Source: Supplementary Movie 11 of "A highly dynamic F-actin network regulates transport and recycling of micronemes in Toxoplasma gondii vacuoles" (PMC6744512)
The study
Toxoplasma tachyzoites multiply inside a parasitophorous vacuole within a host cell (here human foreskin fibroblasts). The authors label parasite actin filaments, motor proteins and secretory organelles, and use super-resolution and live microscopy to study how material is handled while the parasites replicate.

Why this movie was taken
It is part of the description of actin filament organisation and behaviour in live intracellular parasites. The parasites express an actin chromobody fused to Emerald (orange), a nanobody that binds F-actin, and SNAP-tagged myosin A (cyan), which labels the parasite periphery. No drug treatment is stated. Live structured illumination microscopy (SIM). Left panel: both channels merged; right panel: actin channel alone, same field. The printed clock, read as minutes:seconds, runs from 0 to about 4 min 48 s over 30 frames, about 10 s apart. Scale bar 5 µm.

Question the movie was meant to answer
How are the F-actin structures arranged relative to the parasites, and what, if anything, happens to their shape, position and relation to one another over time?

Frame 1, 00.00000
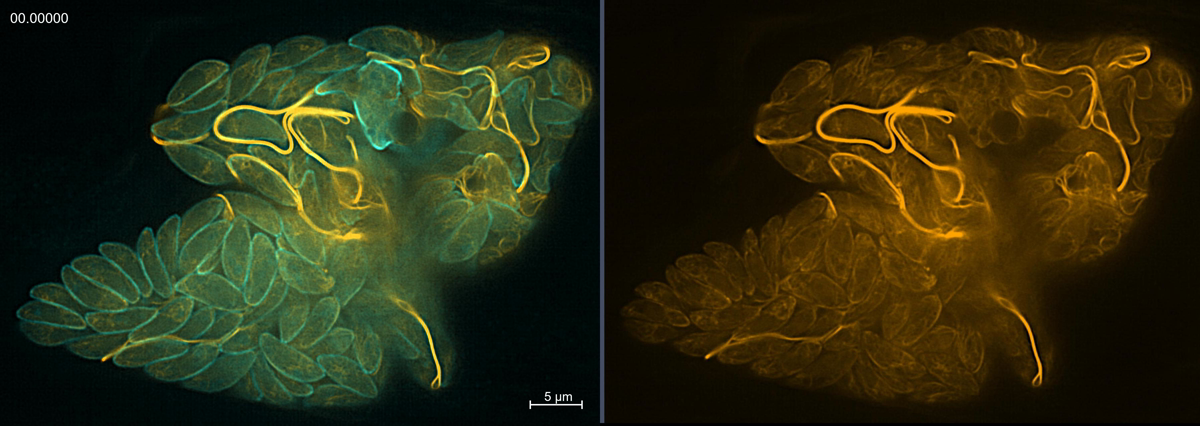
These Toxoplasma tachyzoites have multiplied into crowded groups, within one large vacuole or adjacent ones, inside a host fibroblast. Each daughter is built inside its mother, and from other work, siblings stay joined at their basal ends through a residual body, with membrane tubules containing F-actin linking them so that soluble material and vesicles can pass between cells (PMC5375643). The parasites' actin was long thought to form only short, unstable filaments; purified, unstabilised filaments can instead grow tens of micrometres long while turning over fast (PMC10902351). The chromobody does not measurably raise the amount of F-actin in parasites (PMC5375643), although some bundling by the probe cannot be excluded here. Myosin A sits in the pellicle, where it powers gliding and invasion, so here it outlines each parasite. The experiment asks whether the actin network is fixed scaffolding or gets remodelled as parasites share a vacuole.

At this moment the actin is in two forms. Inside the parasites, the chromobody shows a faint mesh and small patches over a diffuse pool that probably includes unbound probe. Between them, thick cables many micrometres long follow the myosin A outlines: one curves around most of a parasite, then meets other strands at a junction where several run side by side, suggesting bundles. The bundle that leaves the junction away from this large loop carries a small hairpin near its tip. Cables are abundant in the upper group and sparse in the lower one, so the network differs between groups. A single frame cannot show whether any of these cables move, join or break.

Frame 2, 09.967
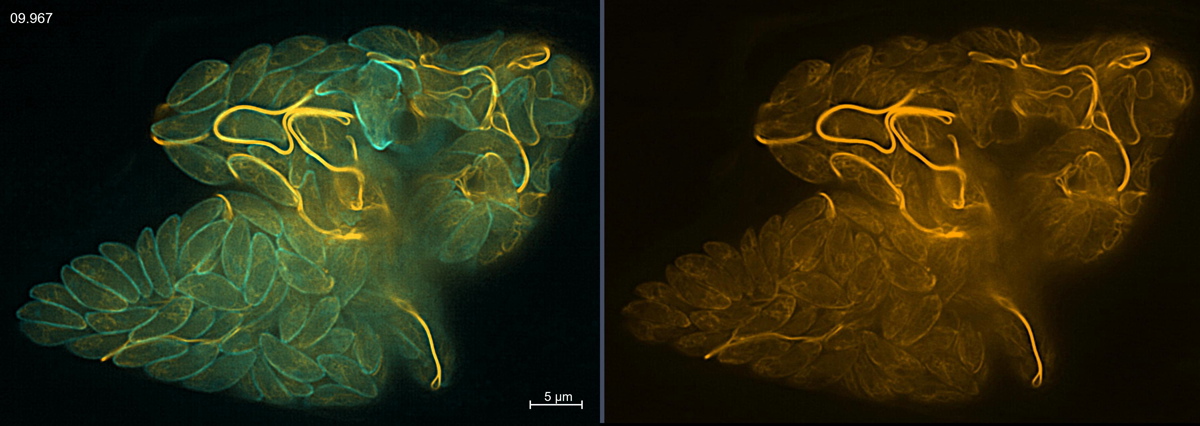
Over these ten seconds the actin network mostly holds its shape, but one cable is bending near its far end. The thick cable running from the junction toward the blurred central region had a bowed last segment. That segment now runs straighter, and its tip curls into a hook about a micrometre across, where it meets fainter strands that have also shifted. The neighbouring myosin A outlines barely move, so the cable itself is moving rather than being carried by a shifting parasite.

The large loop, the junction and the cables elsewhere keep their courses, so the bundles appear stable over seconds yet flexible where less constrained. The bend could come from a myosin pulling, filaments growing or shortening at the tip, or slack in a membrane tubule around the actin; tilting through the focal plane could contribute. One interval cannot separate these, and no cable has clearly joined or broken. The fine mesh inside the parasites also differs slightly, but not beyond possible frame-to-frame noise.

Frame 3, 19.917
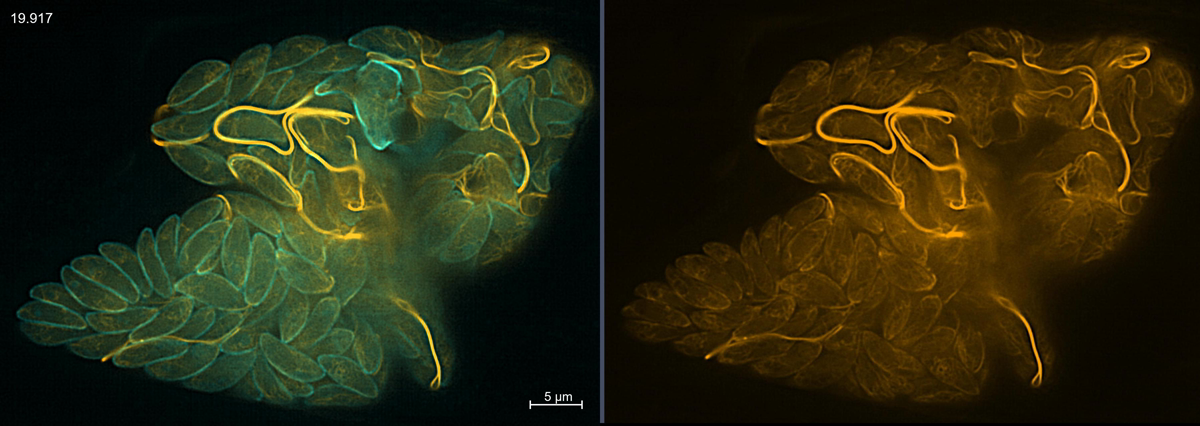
The thick actin bundles mostly hold their arrangement for another ten seconds, and remodelling stays at free-looking ends. The cable that bent earlier keeps its straightened last segment, and its terminal hook has opened slightly into a broader curl instead of springing back. The fainter strands beside the hook have also shifted. This looks more like a flexible end settling into a new position than a brief wobble, though focus could account for part of the change. The large loop and junction stay put, perhaps held by bundling or by the tightly packed parasites around them.

The mobile cable is not the only one to change. Near the outer edge of the upper group, across the blurred centre, another thick cable ended in a small curled hook; that end now opens and runs straight outward from the bend. Two separate ends reshaping within twenty seconds suggests that cable tips are generally less constrained than their shafts.

The finer actin is less constant: the thin strand in the area enclosed by the cables looks shorter and fainter, and the mesh around the basket-like cluster is arranged differently. Filament turnover, sliding or movement out of focus could each explain this. The myosin A outlines barely move, so large parasite movements are not driving these changes, and no cable has clearly joined or broken.

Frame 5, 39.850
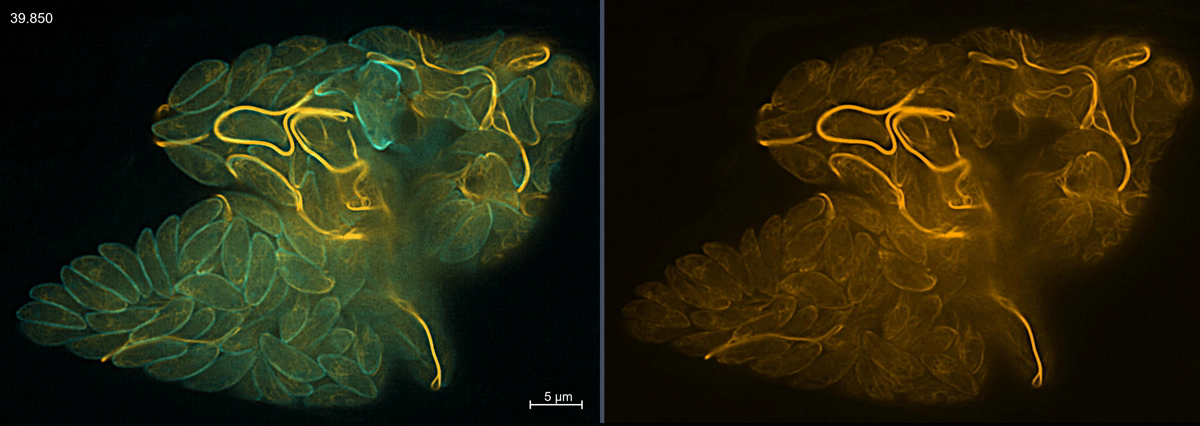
The mobile actin cable near the blurred centre is buckling again, so my earlier suggestion that its end was settling into a new position now looks wrong. Its straight last segment kinks over the first ten seconds as the terminal hook flattens into a bar. It then bows into an S, with a ring a little under a micrometre across beside the bar. The bar stays nearly in place, but the upper bend rises by about half a micrometre until it almost touches the end of a neighbouring thin strand, so this part of the cable is gaining slack or being compressed. Motor-driven sliding, filament growth or movement of a surrounding membrane tubule could do this, as could hidden length entering the focal plane. The ring may be a coil or two crossing strands.

The other end of the same cable is also starting to move. Just below the junction, where it ran tightly beside the large loop, the two are parting slightly, from about 0.5 to just over 0.6 µm between their centres. The hairpin near the tip of the bundle beyond the junction begins to draw back. Slack at the lower end may therefore be arriving from that side.

The thin strand enclosed by the cables is now a longer, smoother arc, so its earlier shortening was probably sliding or defocus rather than disassembly. The large loop and the myosin A outlines hold still.

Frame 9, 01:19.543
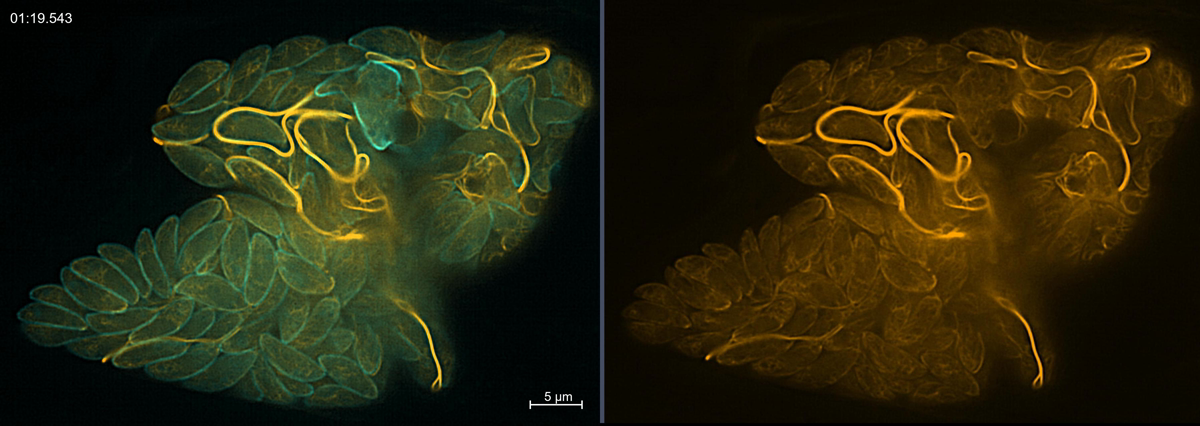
The mobile actin cable is changing its connections as well as its shape. Its upper bend keeps rising, curls over in the first twenty seconds and closes into a narrow loop about 2 µm long. The loop meets the thin strand that had ended beside it, and the two now look continuous, nearly enclosing the neighbouring space. The old continuation below has thinned and dimmed, while its small ring has opened into a broad turn, suggesting that the ring was slack cable.

At the same time the cable peels away from the large loop at the junction: the distance between them just below it nearly doubles, from just over 0.6 to about 1.2 µm, while the large loop stays put. The hairpin near the tip of the bundle beyond the junction goes, and the thick part of that bundle shortens toward the junction by about a micrometre, leaving a single thinner strand. The actin signal of the mobile lower end rises by about a third over these forty seconds. Together these changes suggest that the hairpin was the cable's other end, and that the cable is sliding out of the bundle, through the junction and into the new loop. A motor pulling it is the obvious guess, but local growth at the loop or tilt out of focus could contribute, and overlap in depth could mimic the join with the thin strand.

The basket-like cluster also changes shape, but the myosin A outlines hold still, so parasite movement does not explain the sliding.

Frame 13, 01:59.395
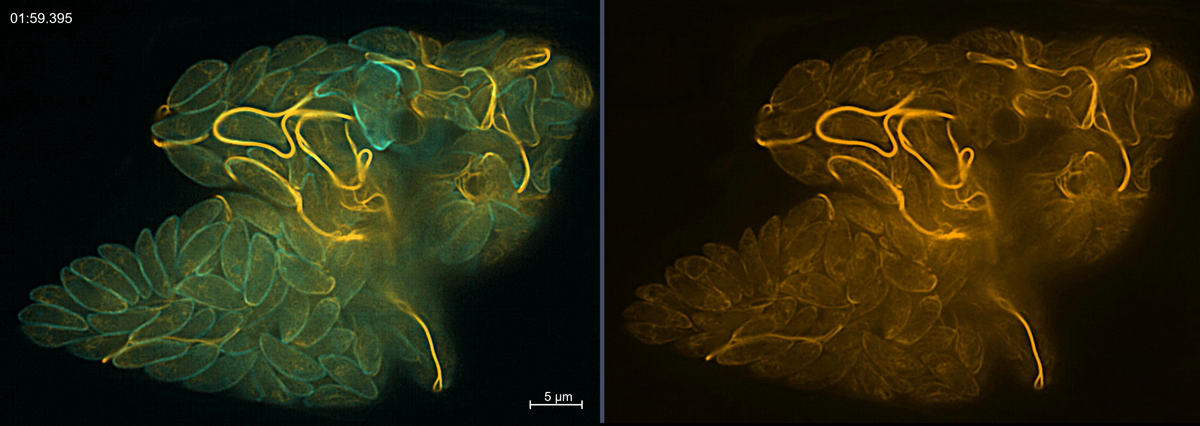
The mobile actin cable keeps gaining length at its lower end, while its contact with the thin strand persists. Its lower bend sags by about 0.6 µm and the crest of the loop rises by about 0.5 µm, so the loop becomes slightly longer, narrower and more upright. Its base now looks like a stem where strands run side by side, as expected if crosslinkers or motors are zipping filaments together; that mechanism is a guess. The thin strand stays against the loop through all forty seconds but does not follow its small shift, so a true join and a close crossing in depth both remain possible.

The bundle beyond the junction thins further and loses about 15% of its signal, while the large loop keeps its brightness. This fits the cable continuing to slide out of the bundle and into the loop, although disassembly there or loss of focus could also dim it.

Below the loop, the older continuation remains attached but dimmer, and its broad turn draws in and folds, mostly in the last ten to twenty seconds. Slack may be passing up into the loop, or filaments may be leaving the bundle or the focal plane.

The hole within the basket-like cluster becomes better outlined, so fine remodelling is not confined to this one cable. The large loop and the myosin A outlines hold still.

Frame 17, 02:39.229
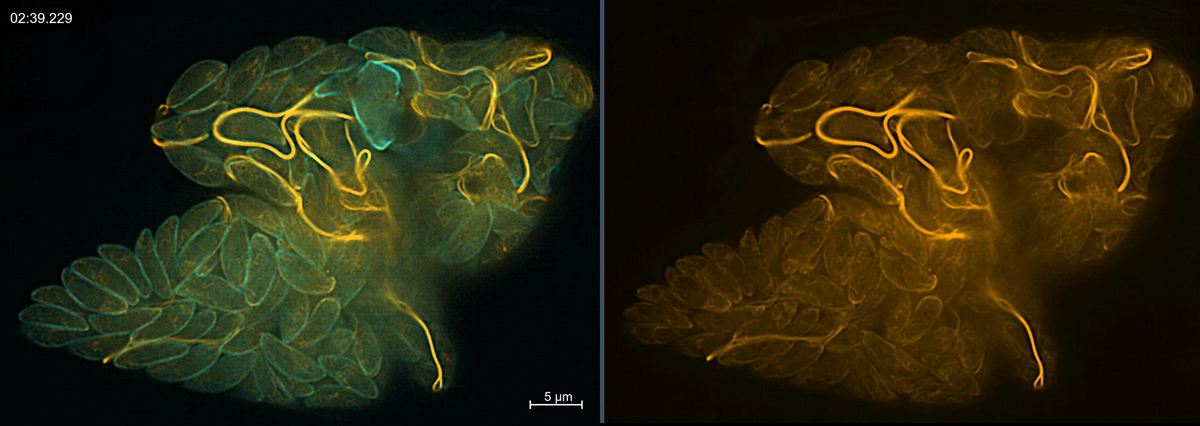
The mobile actin cable now runs mainly into the new loop, as its older lower branch loses its distinct form. The branch's broad turn collapses mostly within the first twenty seconds, leaving faint, splayed strands and a thin bar below. Its bright link to the cable is no longer clear, so the branch may have been released, disassembled or lifted out of focus.

Meanwhile, the cable's rounded lower bend sinks by another half micrometre, sharpens into a corner, then flattens into a short, kinked base by the end. The loop and the thin strand beside it stay nearly in place, so their contact lasts, although two still strands at different depths would look the same. A bend that changes shape between steadier points suggests local tension or sliding, probably from motors or crosslinkers, although no motor is seen acting on it.

At the junction the cable stays well apart from the large loop, with no further widening, while the bundle beyond fades slightly; most of the peeling is over. The pointed side of the basket-like cluster smooths into a crescent. The large loop and the myosin A outlines hold still, so stable bundles coexist with local rewiring.

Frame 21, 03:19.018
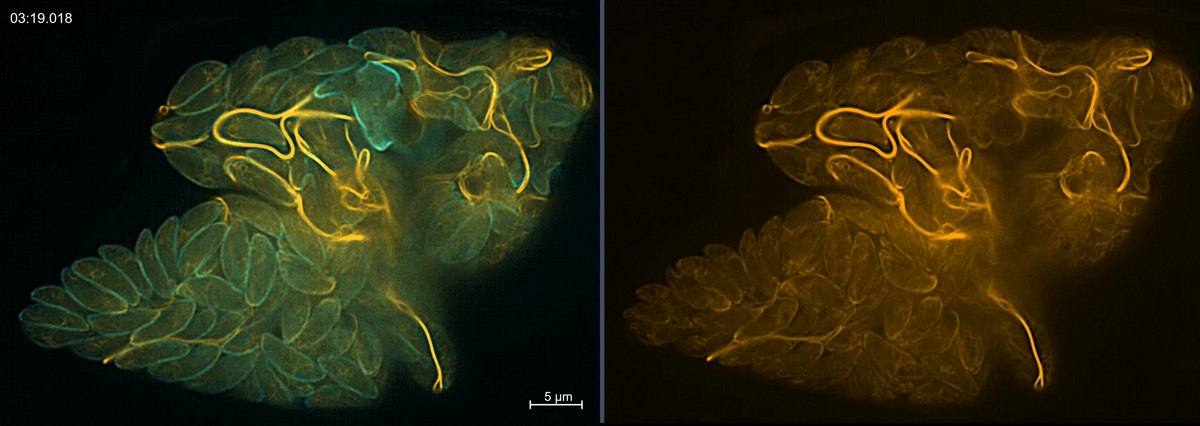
The mobile actin cable is now engaging the strands beneath it, so the lower branch I described as lost was probably displaced or out of focus rather than disassembled. Over the first twenty seconds the cable's kinked base deepens into a V. The splayed strands below then curve up from the thin bar into a ring that seems to meet the base. By the end, the tip of the V reaches this tangle and forms a small curl. Reappearance within about twenty seconds fits existing filaments sliding or returning to focus, though fresh assembly is possible, and overlap could mimic the contact.

The upper loop narrows and its stem dims, as if cable were being drawn from it toward the base, though tilt could do the same. The thin strand still lies against it, about two minutes after they met, but now shows as a separate line a few tenths of a micrometre from the loop's arm, so it is not clearly fused.

At the tip of the upper group, just outside a parasite pole, an arch of F-actin closes into a complete ring about a micrometre across. Ring closure at a pole shows that remodelling is not limited to the long cables; curling of a short bundle or actin around a small membrane body could make it.

The basket-like cluster's ring becomes rounder. The large loop and the myosin A outlines hold still, and the cable keeps its distance from the loop at the junction.

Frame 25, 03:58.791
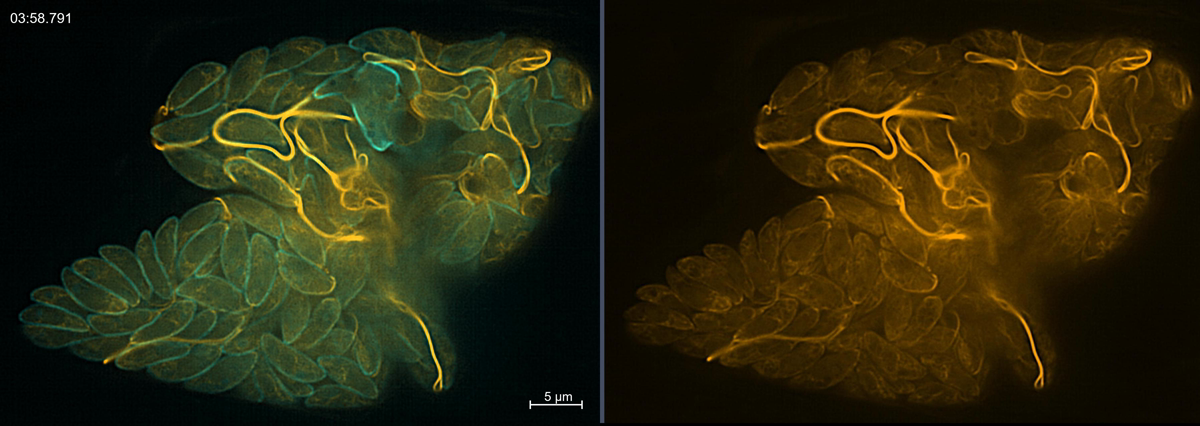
The mobile actin cable gives up its long V and starts to turn back onto the lower branch, so its path into the upper loop was not a final state. Over the first twenty seconds the V-shaped base still ends in a small curl, while the ring below strengthens. Within the next ten seconds the V gives way: the cable now makes a short, rounded turn about 2 µm nearer its straight segment, and wavy fine strands lie where the tip had been. By the end this turn touches the ring, while a fainter arm still climbs from it toward the upper loop, so both routes coexist. The ring's far end stays fixed beside the blurred centre, suggesting an anchor there.

So large a change in ten seconds is easier to explain by a bundle slipping or letting go of part of its length than by slow growth. The upper loop shortens by roughly a third and its stem fades, although the thin strand still touches it. Material may be sliding from loop to ring, probably through motors or changing crosslinks, but filament turnover or tilt out of focus could contribute.

The basket-like cluster's ring loses some of its rounded outline, and the small actin ring at the parasite pole begins to open. The large loop and the myosin A outlines stay put, so bundles can exchange contacts without the parasites moving.

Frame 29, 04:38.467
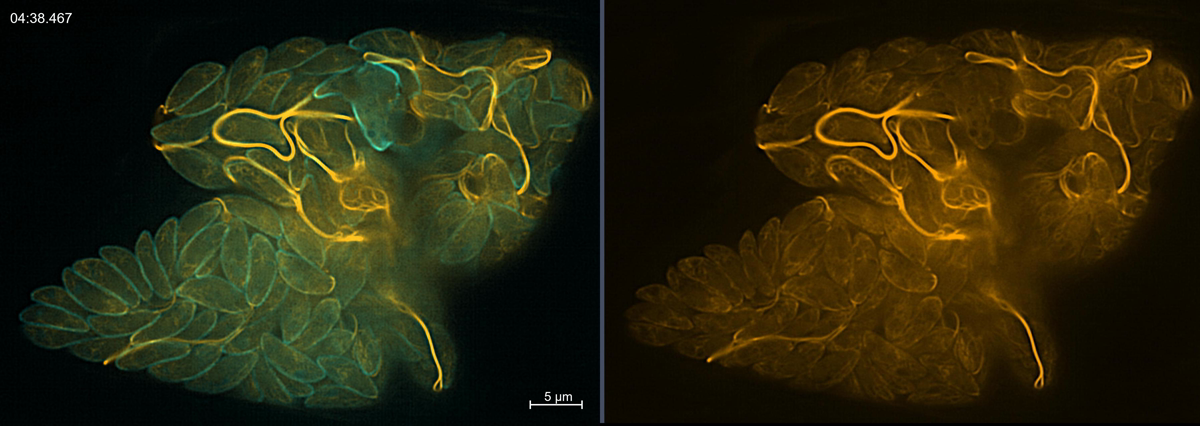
The mobile actin cable does not keep its new route: the lower branch opens into a small meshwork and the upper loop collapses. In the first ten seconds the cable straightens down into the branch and its arm to the upper loop fades, as the single wavy strand reaching the far anchor splays into several. The branch then widens into a basket of fine loops still converging on that anchor. In the last twenty seconds the cable's straight segment turns away again toward the old loop, leaving only a faint connection to the basket. The loop itself has closed up into short prongs and a bright spot at the end of the thin strand. The splaying suggests that one bundle is separating into its component strands, probably as crosslinks release or motors slide them apart. New filaments or strands entering focus could contribute.

At the parasite pole on the edge of the upper group, the small actin ring breaks down into two bright spots, so this structure too lasts only minutes. Its spots outshine the ring, which fits actin gathering rather than simple loss, though a turn of the ring on edge could look alike.

Elsewhere, the cable in the lower group keeps its small eye, where strands part and rejoin, supporting a multi-strand bundle. The large loop and the myosin A outlines hold still. Connections in this network are therefore probably reversible over tens of seconds, while the main bundles persist for minutes.

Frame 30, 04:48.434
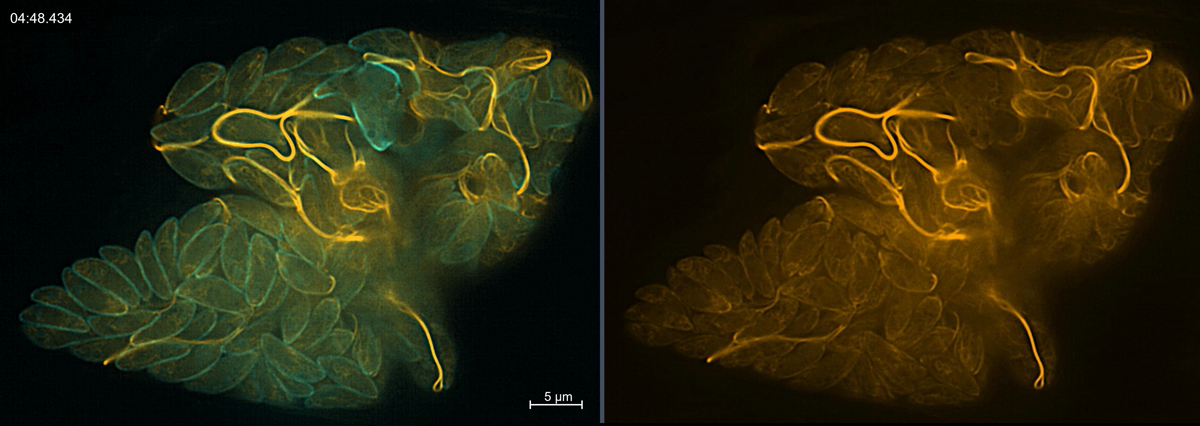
The actin strands of the lower branch are rearranging again, and the mobile cable is now poorly joined to both of its former partners. Over these ten seconds, the branch's rounded inner loops lengthen into several arcs that still converge on the anchor beside the blurred centre, and its outer rim looks more continuous. The strands may be partly re-bundling after splaying, through sliding or new crosslinks, although turnover or a slight change of focus could give the same pattern. The cable's lower end rounds into a tight curl, with only faint, hazy signal leading to the basket or to the old loop. What remains of the loop is a short, bright cap at the end of the thin strand.

The large loop and the lower-group cable persist, and the myosin A outlines stay nearly in place, while the bundle beyond the junction, thick at the start, is now a thinner one with about half its signal. The fine mesh inside the parasites has also kept changing, over tens of seconds, faster than the cables. Over almost five minutes, this network therefore combines lasting bundles with strands that bend, slide, join and separate without large parasite movements. Which motors or crosslinkers drive this, and whether the strands carry material between parasites, cannot be told here.

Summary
Toxoplasma parasites packed together share an F-actin network of thick cables running between myosin A-outlined cells, plus a fine mesh inside each cell. The large loop and the lower-group cable kept their courses throughout. One cable near the blurred centre was remodelled repeatedly. Its end straightened and hooked by 0:10, then buckled by 0:40. Between 0:20 and 1:20 it peeled away from the large loop at the junction, its distance rising from about 0.5 to 1.2 µm. A hairpin at the other end of the junction's bundle drew back, while a new loop about 2 µm long grew at the cable's lower end and met a thin strand. Sliding of the cable through the junction is the simplest explanation. Its lower branch faded by 2:40 and reappeared as a ring by 3:19. The cable's V-shaped base gave way by 3:49, and it ran straight into the branch by about 4:09. The branch then splayed into a basket while the upper loop collapsed to a short cap (4:38–4:48). Elsewhere, a second cable's hooked end opened by 0:20, a small ring closed at a parasite pole by about 3:00 and broke into two spots by 4:38, and the basket-like cluster became more ring-like. Parasite outlines barely moved, so the cables were not simply carried by them.

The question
The movie answers most of it. It clearly shows F-actin as long cables between and around parasites and a finer mesh within them (0:00), and it shows that some cables change shape and position while others stay put (0:00, 0:40, 1:59, 3:59, 4:48). It also shows changing relations: one cable separated from another at the junction by 1:20, and the same cable gained and lost apparent contact with a thin strand, the lower branch and the upper loop. Overlap in depth and strands leaving focus mean that fusion and breakage are not proven. In earlier work such strands lay inside membrane tubules 50–60 nm wide, and their signal recovered from bleaching in about a minute (PMC5375643), so turnover could act on the timescale seen here. The movie does not show the driving force, filament polarity, a surrounding membrane or transport between parasites.

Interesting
First, the bundle beyond the junction loses about half its signal over the movie, while three steadier cables lose only about 10–20%. The mobile end gains roughly 40% by about 1:50, then falls below its starting value. This fits actin sliding from one end of the cable to the other, followed by net loss or defocus. Confidence is moderate, since the brightest cables are saturated and only one plane was imaged; volumetric imaging and photoactivated actin marks would test it.

Second, the F-actin ring at a parasite pole, about a micrometre across, forms and collapses within minutes, outside the myosin A outline. It might be a curled bundle or actin around a small membrane body shed or recycled there. The sequence is clear but the cause is a guess; a membrane marker and faster three-dimensional imaging would help.

Third, myosin A is unusually bright along an irregular body in the upper group that lacks the normal parasite shape and has few cables. It could be a dying parasite or residual-body material retaining pellicle. Confidence is low; inner membrane complex and viability markers, with longer imaging, would distinguish these.

